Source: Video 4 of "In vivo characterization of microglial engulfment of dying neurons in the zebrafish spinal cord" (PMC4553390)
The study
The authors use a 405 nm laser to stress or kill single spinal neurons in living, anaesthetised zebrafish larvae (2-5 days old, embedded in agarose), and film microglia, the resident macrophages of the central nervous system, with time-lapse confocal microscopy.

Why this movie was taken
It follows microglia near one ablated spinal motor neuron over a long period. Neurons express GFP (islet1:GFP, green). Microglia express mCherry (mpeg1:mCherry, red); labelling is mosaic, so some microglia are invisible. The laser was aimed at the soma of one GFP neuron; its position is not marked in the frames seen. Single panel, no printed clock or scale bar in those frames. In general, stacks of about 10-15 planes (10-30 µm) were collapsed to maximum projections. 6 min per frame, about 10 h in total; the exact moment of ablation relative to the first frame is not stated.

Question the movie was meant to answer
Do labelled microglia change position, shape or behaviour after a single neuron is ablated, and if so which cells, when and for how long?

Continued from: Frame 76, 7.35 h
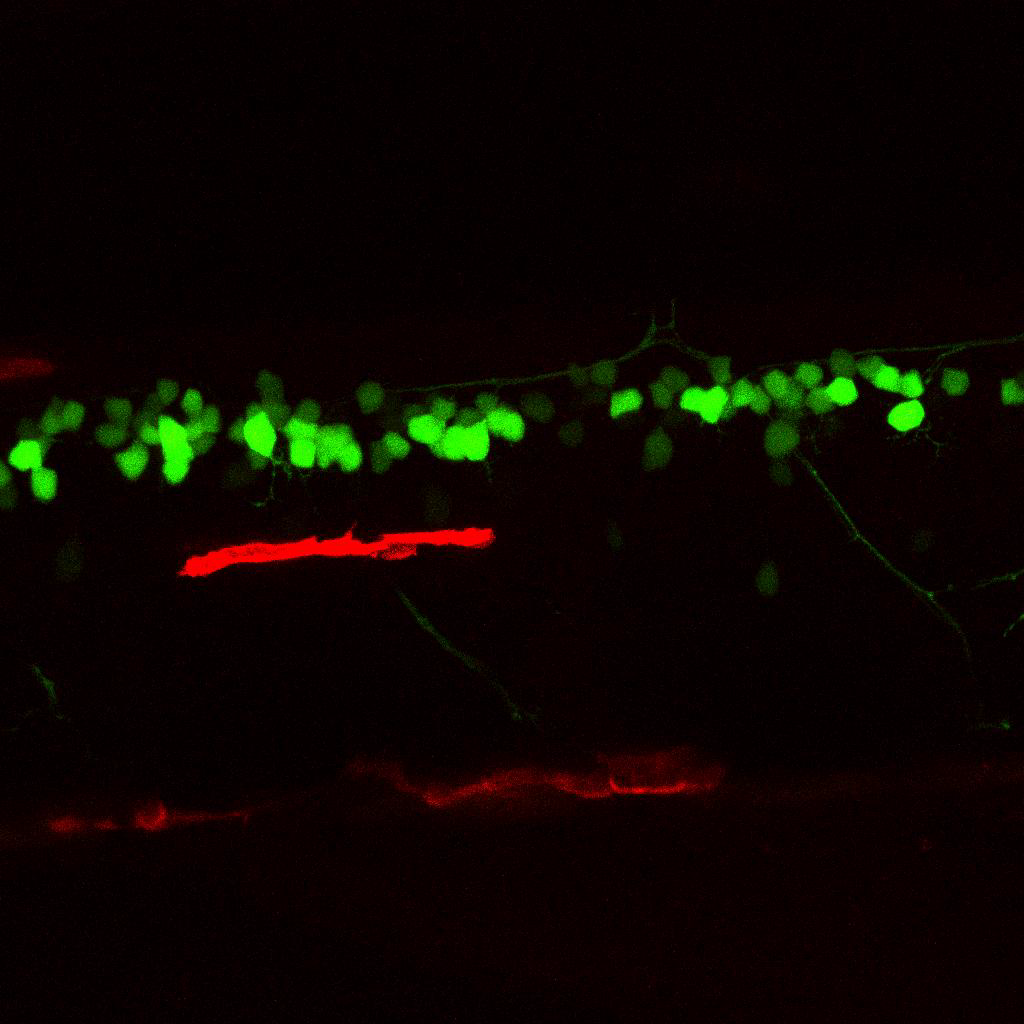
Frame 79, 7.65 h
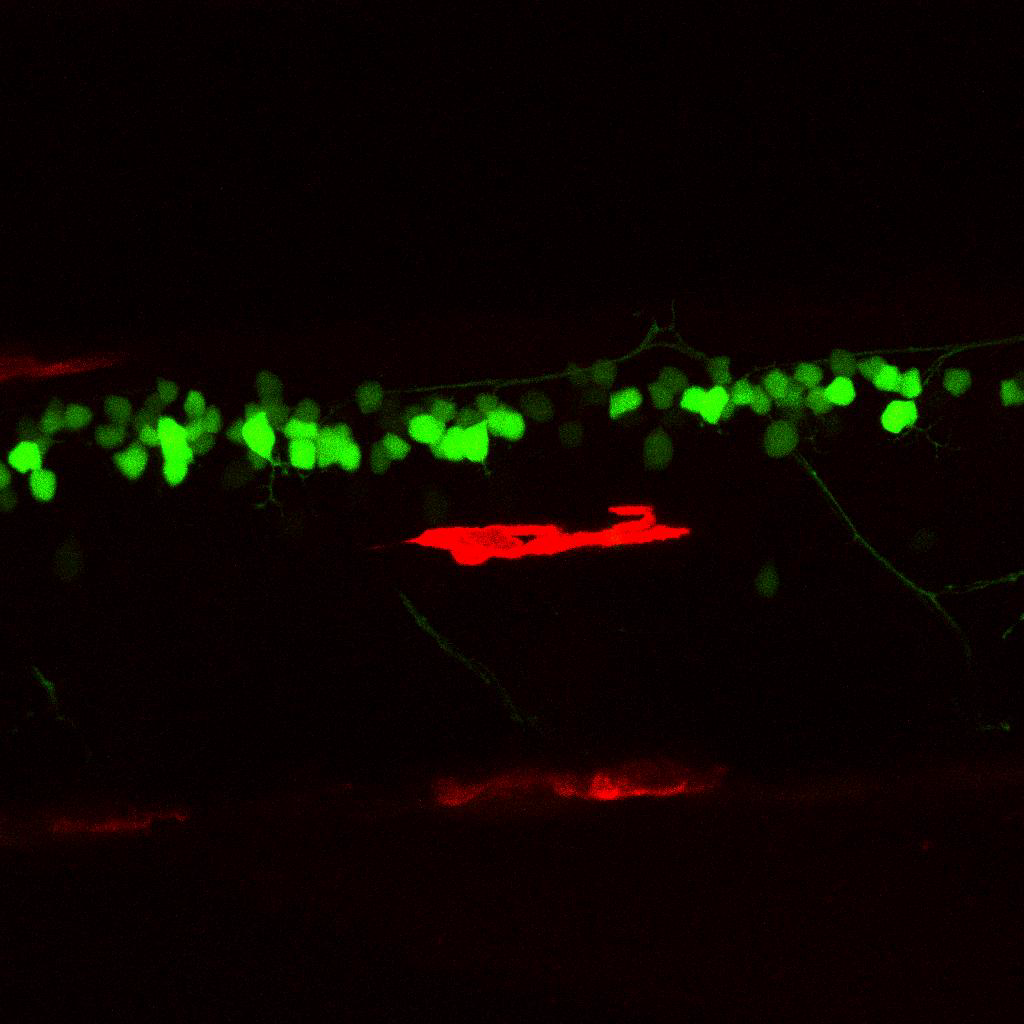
The second newcomer runs to the level of the injury and a little past it, then stops advancing and begins to probe. Its front gains three to four soma widths in each of the first two six-minute steps and then stalls about three soma widths beyond the gap's level, while its rear keeps being drawn in, so the cell shortens and thickens. It probably keeps contracting its rear after its leading edge loses traction or meets a cue. The front forks, and one short branch rises toward the row and hooks back toward the gap. The main axis stays parallel to the row and nothing enters the gap, so a pause in patrol remains likelier than late recruitment; the first newcomer stalled near this level too, before turning back. The dim GFP body it now covers was covered by that cell as well, and survived.

On the opposite side of the row, an mCherry-positive tip pushes two to three soma widths back into view. The departed microglial cell's end had never quite left view here, so this is most likely the same cell reversing, though a neighbour entering behind it cannot be excluded. It is still far from the gap. Neighbouring somata persist, and distant-track cells only reshape.

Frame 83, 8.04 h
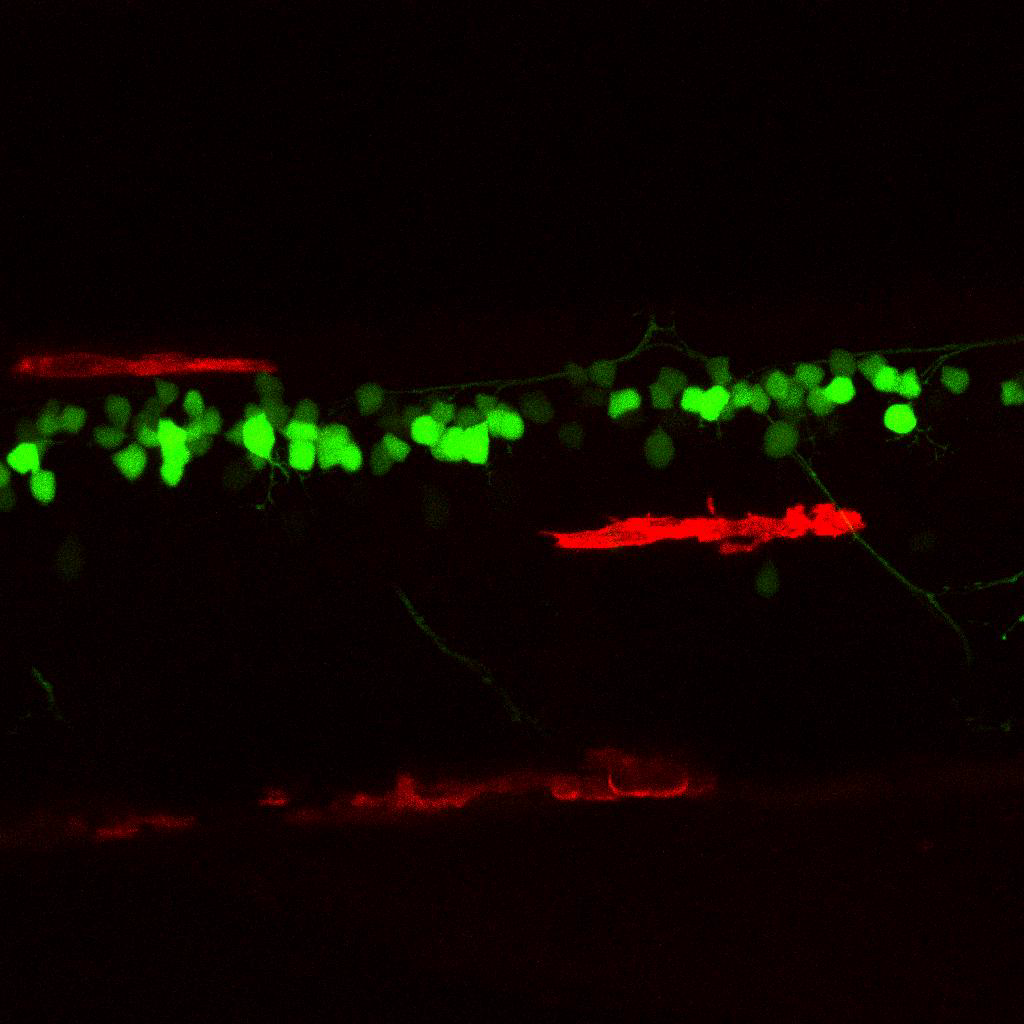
The second newcomer resumes migration and passes the injury, making its pause a brief stop on patrol rather than late recruitment. Its front gains about three soma widths, nearly stalls for 12 minutes, then surges again, while its rear is drawn in steadily. It finishes with its trailing end near the level of the gap and its ruffled front overlapping the next motor-axon bundle, which remains continuous there. The hook toward the row retracts, regrows as a lobed process at nearly the same tissue position and shrinks again as the body slides by, perhaps marking a temporary adhesion. The dim GFP body behind it is exposed intact.

Across the row, an mCherry-positive cell comes fully into view, its front advancing five to six soma widths toward the gap. It emerges from the same end where the originally recruited microglial cell was last seen, so it is most likely that cell reversing; it remains well short of the injury.

Neighbouring somata persist. On the distant track, one cell holds a cup-like bright rim around a dimmer space, possibly a large vacuole or a fold, while its neighbour stretches away.

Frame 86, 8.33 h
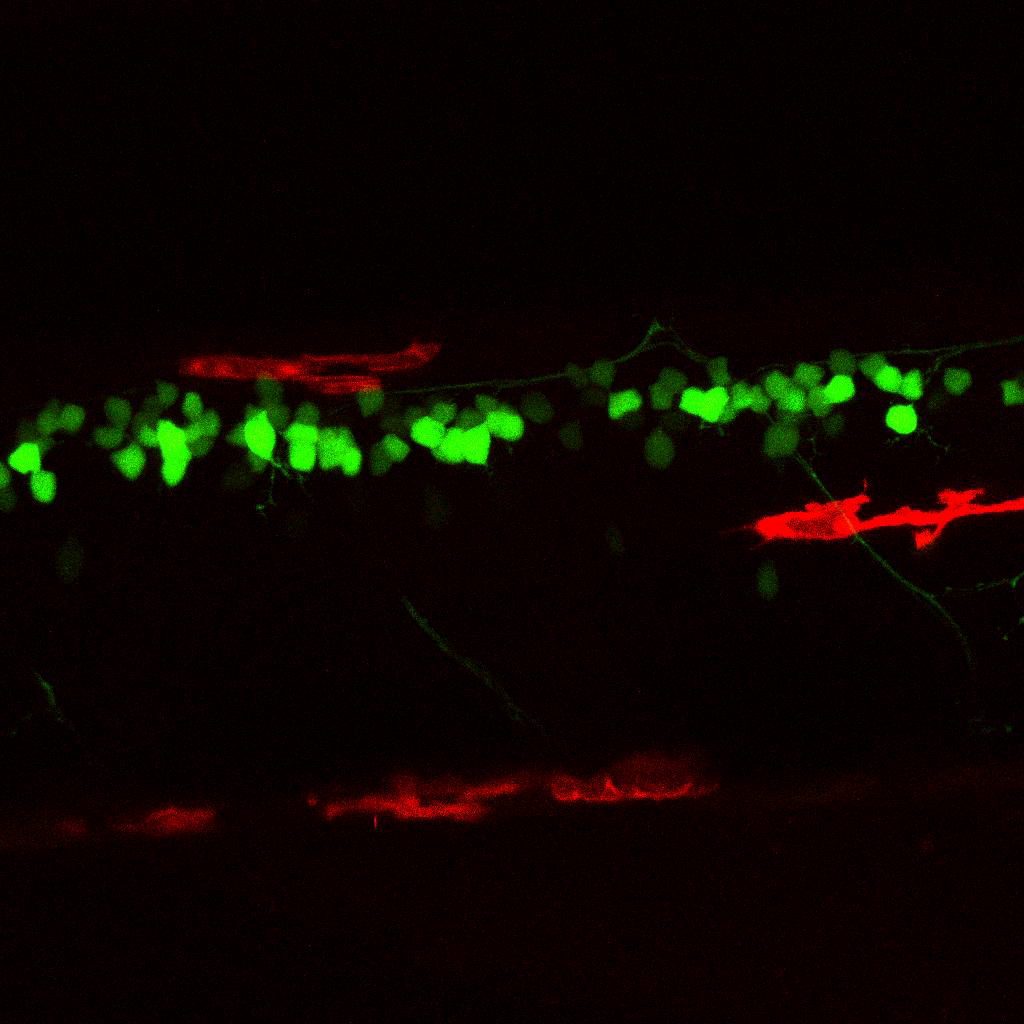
The second newcomer moves away past the injury by letting two fronts compete. Its leading edge barely advances at first while its rear is drawn in about three soma widths. It then forks at the motor-axon bundle, with a broad fan toward intact somata and a narrow arm along the row. Within six minutes the fan shrinks to a spiky stub while the arm surges out of view and the body follows, probably because protrusive actin and adhesion become concentrated in one branch. A small lobe beneath the cell stays put until the rear passes, fitting a temporary anchor. The axon stays continuous, and another dim GFP body is uncovered intact.

Across the row, the possible returning microglial cell shortens, then accelerates toward the gap, gaining about six soma widths overall. Its front splits into two arms, one skirting somata beside the overlying neurite, but still stops several soma widths short. Re-recruitment or patrol remains open.

Distant-track cells reshape locally; the cup-like rim becomes scalloped, making a fold likelier than a stable vacuole.

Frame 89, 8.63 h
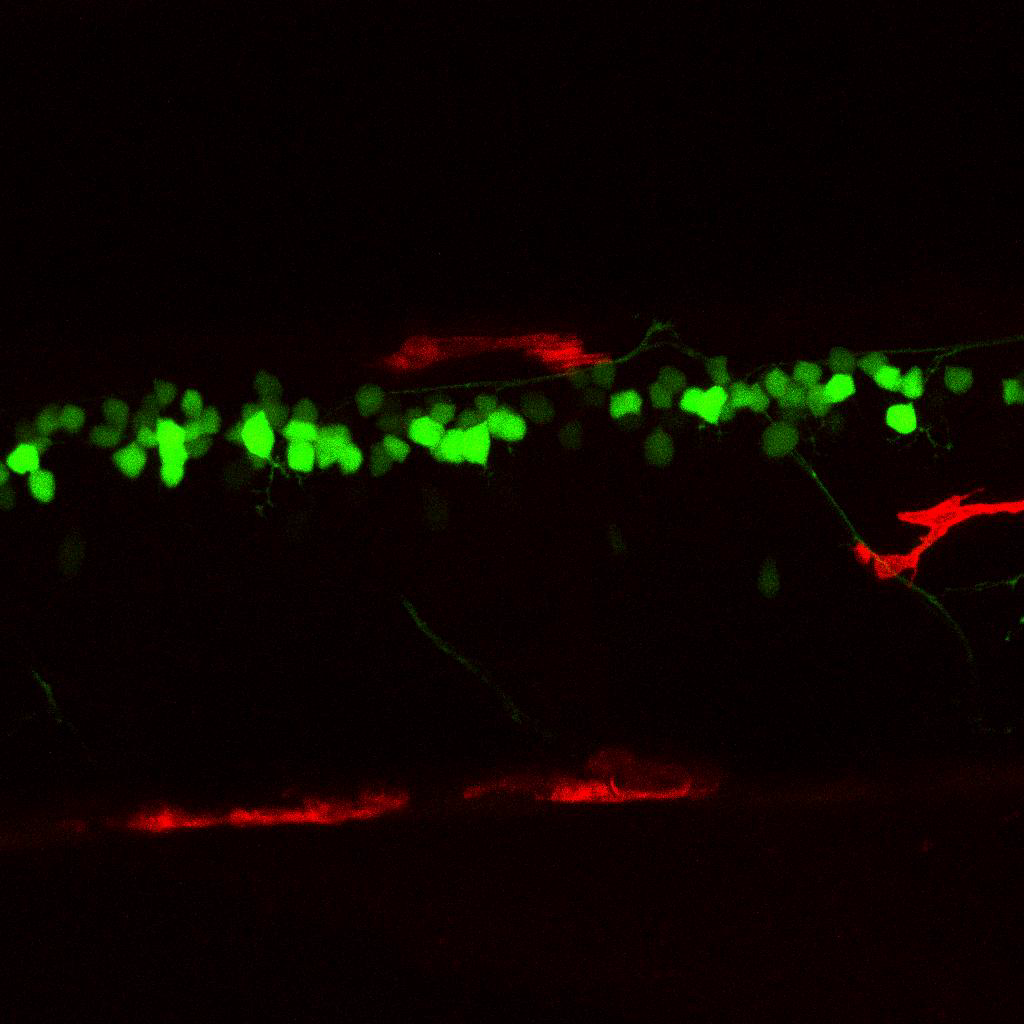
The possible returning microglial cell draws up beside the injury, about eight and a half hours after the GFP loss. It retracts one of its two arms and thrusts the other forward four to five soma widths in six minutes. It then stalls before hauling up its rear and spreading a ragged front over the neurite and dim somata at the row's edge. That stop-and-go is typical of protrusion alternating with rear contraction. Nothing enters the gap, so renewed attraction and repeated patrol both remain possible.

The second newcomer drags its body farther away but grows a stub beneath it into a bent process that reaches the motor axon and spreads along it as a lobed foot. This is probably contact-dependent surveillance, because the axon stays continuous.

On the distant track, one cell slides until it overlaps its neighbour. The smooth curved rim in another recurs for at least 12 minutes, so I was too quick to favour a fold over a vacuole.

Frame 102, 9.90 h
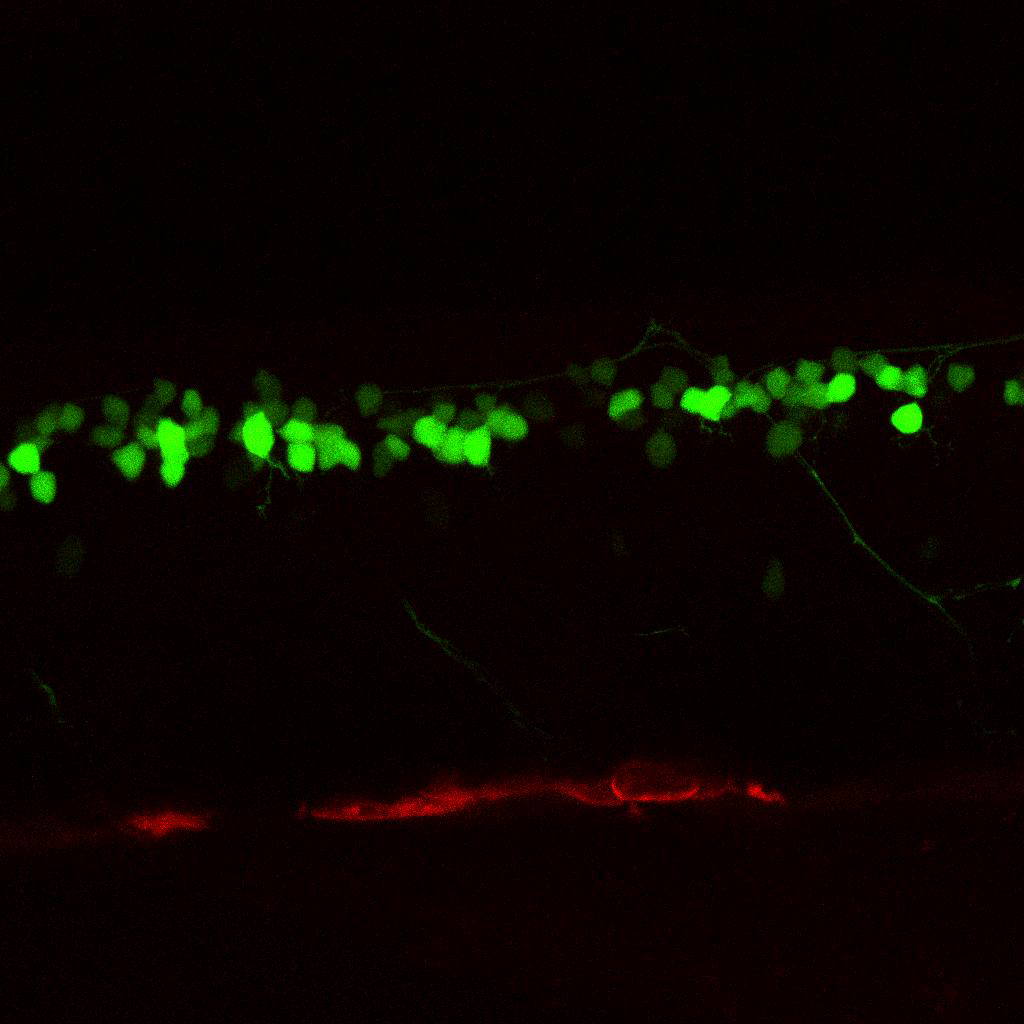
The returning microglial cell does not re-enter the injury. By 8.8 h its whole body has slid along the overlying neurite to the level of the gap and beyond. It then dims, with a faint trace continuing along the row until about 9.4 h, suggesting that it migrates onward while leaving the imaged depth. This favours patrol over renewed attraction.

The second newcomer has almost left by 8.8 h, releasing its foot from the motor axon. The axon stays continuous where it was touched. Farther out, however, this axon's end has faded to a few faint beads with a break before them, and the far part of the next axon has also dimmed, although both keep their signal nearer the row. Degeneration of distal ends would look like this, but so would a slow tilt or focus drift. No labelled microglia remain near the row, and no bright soma has returned to the gap. The sustained labelled response was one cell, present for about five hours. A thin GFP-positive process reappears below the row from about 9.6 h; it was briefly visible at 6.8 h, so it probably comes and goes with focus rather than growing.

On the distant track, the smooth rim holds its place for over an hour, making my scalloped-fold interpretation unlikely. That macrophage probably surrounds a large vacuole or is moulded around an unlabelled structure.

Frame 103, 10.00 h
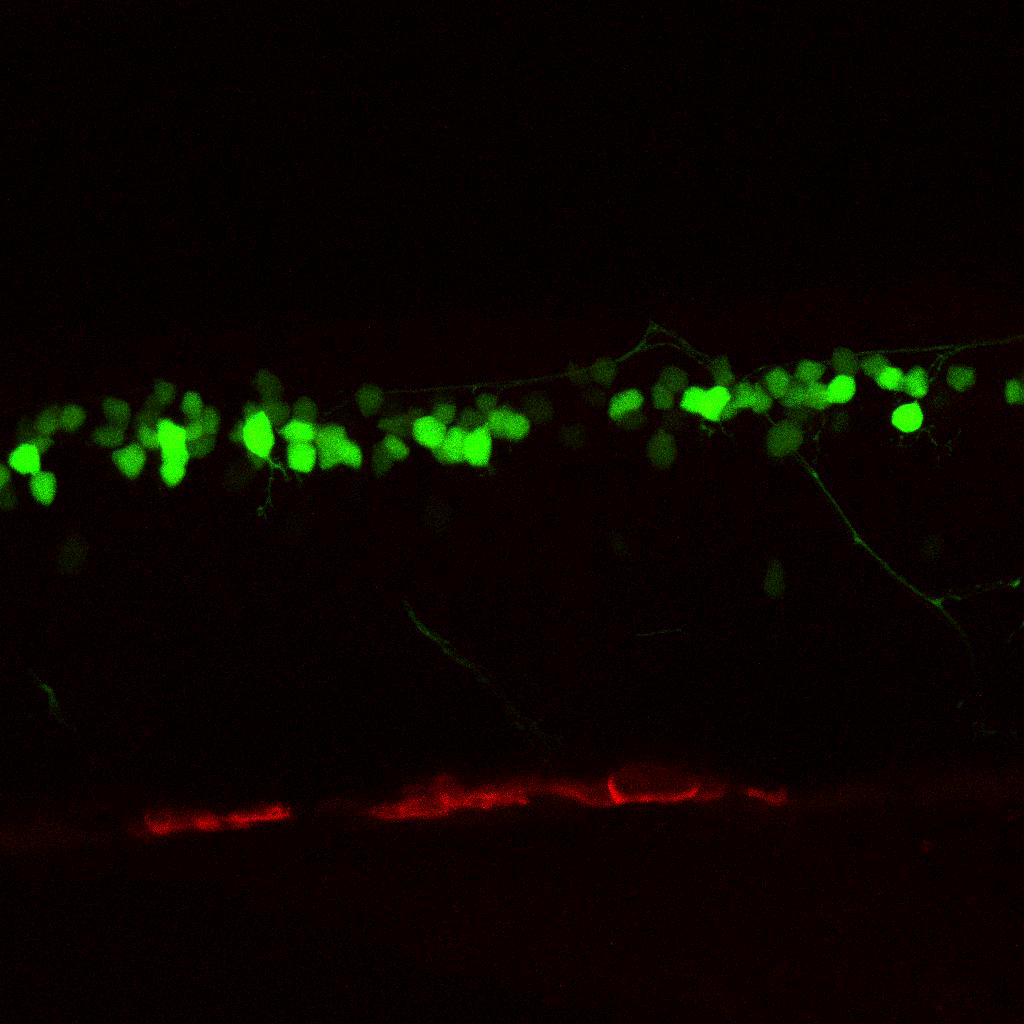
The injury site stays quiet as the movie ends: no labelled microglia are near the row, its bright soma has not returned, and neighbouring neurons persist. Motor axons persist near the row, while the distal ends of two remain faint and one looks broken, whether through focus drift or degeneration. The thin GFP-positive process below the row dims without lengthening, again fitting a focus shift rather than growth.

The remaining activity is on the distant track. One cell, probably a macrophage outside the cord, extends about three soma widths along it in six minutes, while the facing end of the next cell withdraws by about two. A gap remains between them, so retraction on contact is not shown; both may simply be shuttling along a shared boundary. The smooth curved rim stays in place, again fitting a large vacuole or moulding around an unlabelled structure.

Overall, one labelled cell arrived within about 20 minutes, rounded up, probed and left after about five hours. Clearance of the dead neuron is plausible, but engulfment was never directly visible, and unlabelled microglia may have taken part.

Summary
Microglia survey the spinal cord with motile processes and can migrate to dying cells and clear them. A bright soma group in the islet1:GFP row loses its signal between 0.00 and 0.10 h, probably through ablation, while neurons within about three soma widths lose 40-60% of theirs, a halo that fits bleaching by the beam. One mCherry-positive microglial cell polarises toward the gap by 0.20 h, reaches it by 0.29 h, and becomes a smooth, rounded cell by 0.88 h, as suits a phagocyte. From about 1 h it extends and retracts probing processes, and by 2.84 h it branches along the overlying neurite while its body stays anchored. It begins leaving at about 4.7 h and is clear by 5.4 h. Other mCherry-positive cells come along the motor-axon side, probably dorsal: the first (0.6-2.0 h) reaches the gap's level, stalls and retreats the way it came, and the second (6.9-8.8 h) pauses and passes on. Neither enters the gap. A cell, most likely the original recruit reversing, passes on the far side at 7.65-9.4 h. Macrophage-like cells shuttle along a distant track throughout. Neighbouring neurons persist.

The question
The movie answers partly. Yes: one labelled cell changes position, shape and behaviour, arriving within 20 minutes and staying about five hours. The frames from 0.00-0.49 h show recruitment, 0.88 h rounding, 2.84 h renewed branching, and 4.7-5.4 h departure. Later passers-by look more like patrol (7.65 h), and the gap is free of labelled microglia at 10.00 h. Engulfment is not shown, because the dead soma lost its GFP and mCherry saturates in the rounded cell. In related work by this method some microglia engulfed the injured soma and others only touched it (PMC6096729), so arrival alone does not prove clearance. The ablation time and target are inferred, some lost GFP may be bleaching of living neurons, the pre-injury baseline is a single frame, there is no unablated control, and unlabelled microglia may respond unseen.

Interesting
First, the recruit holds dark, bright-rimmed compartments, first clear at about 2.0 h, one lasting in a lobe to 4.1 h or later. They could be slowly processed phagosomes, but a similar ring at 3.3 h opened into a branch within minutes, so hollow or flattened lobes are also possible; my confidence is low to moderate. A photostable, acid-resistant neuronal label plus a lysosomal dye would test this.

Second, labelled cells pause near the gap but do not enter. The first turned back while the recruit occupied it (about 1.3 h); the second passed after it left (7.65 h). The injury cue may be short-lived or consumed by the first responder. My confidence is low, since patrol alone explains it. Removing the recruit early, or imaging an extracellular ATP sensor, would separate these.

Third, fine branched processes become visible below an intact soma by 2.84 h and persist to 10.00 h, and a motor-axon side branch looks longer, yet the distal ends of two motor axons fade over the movie and one looks broken after about 8.7 h. This could be normal or compensatory growth beside degeneration of some axon ends; a slow focus shift or tilt could mimic all of it. My confidence is low. Deeper stacks with membrane-labelled neurons in ablated and control larvae would test it.

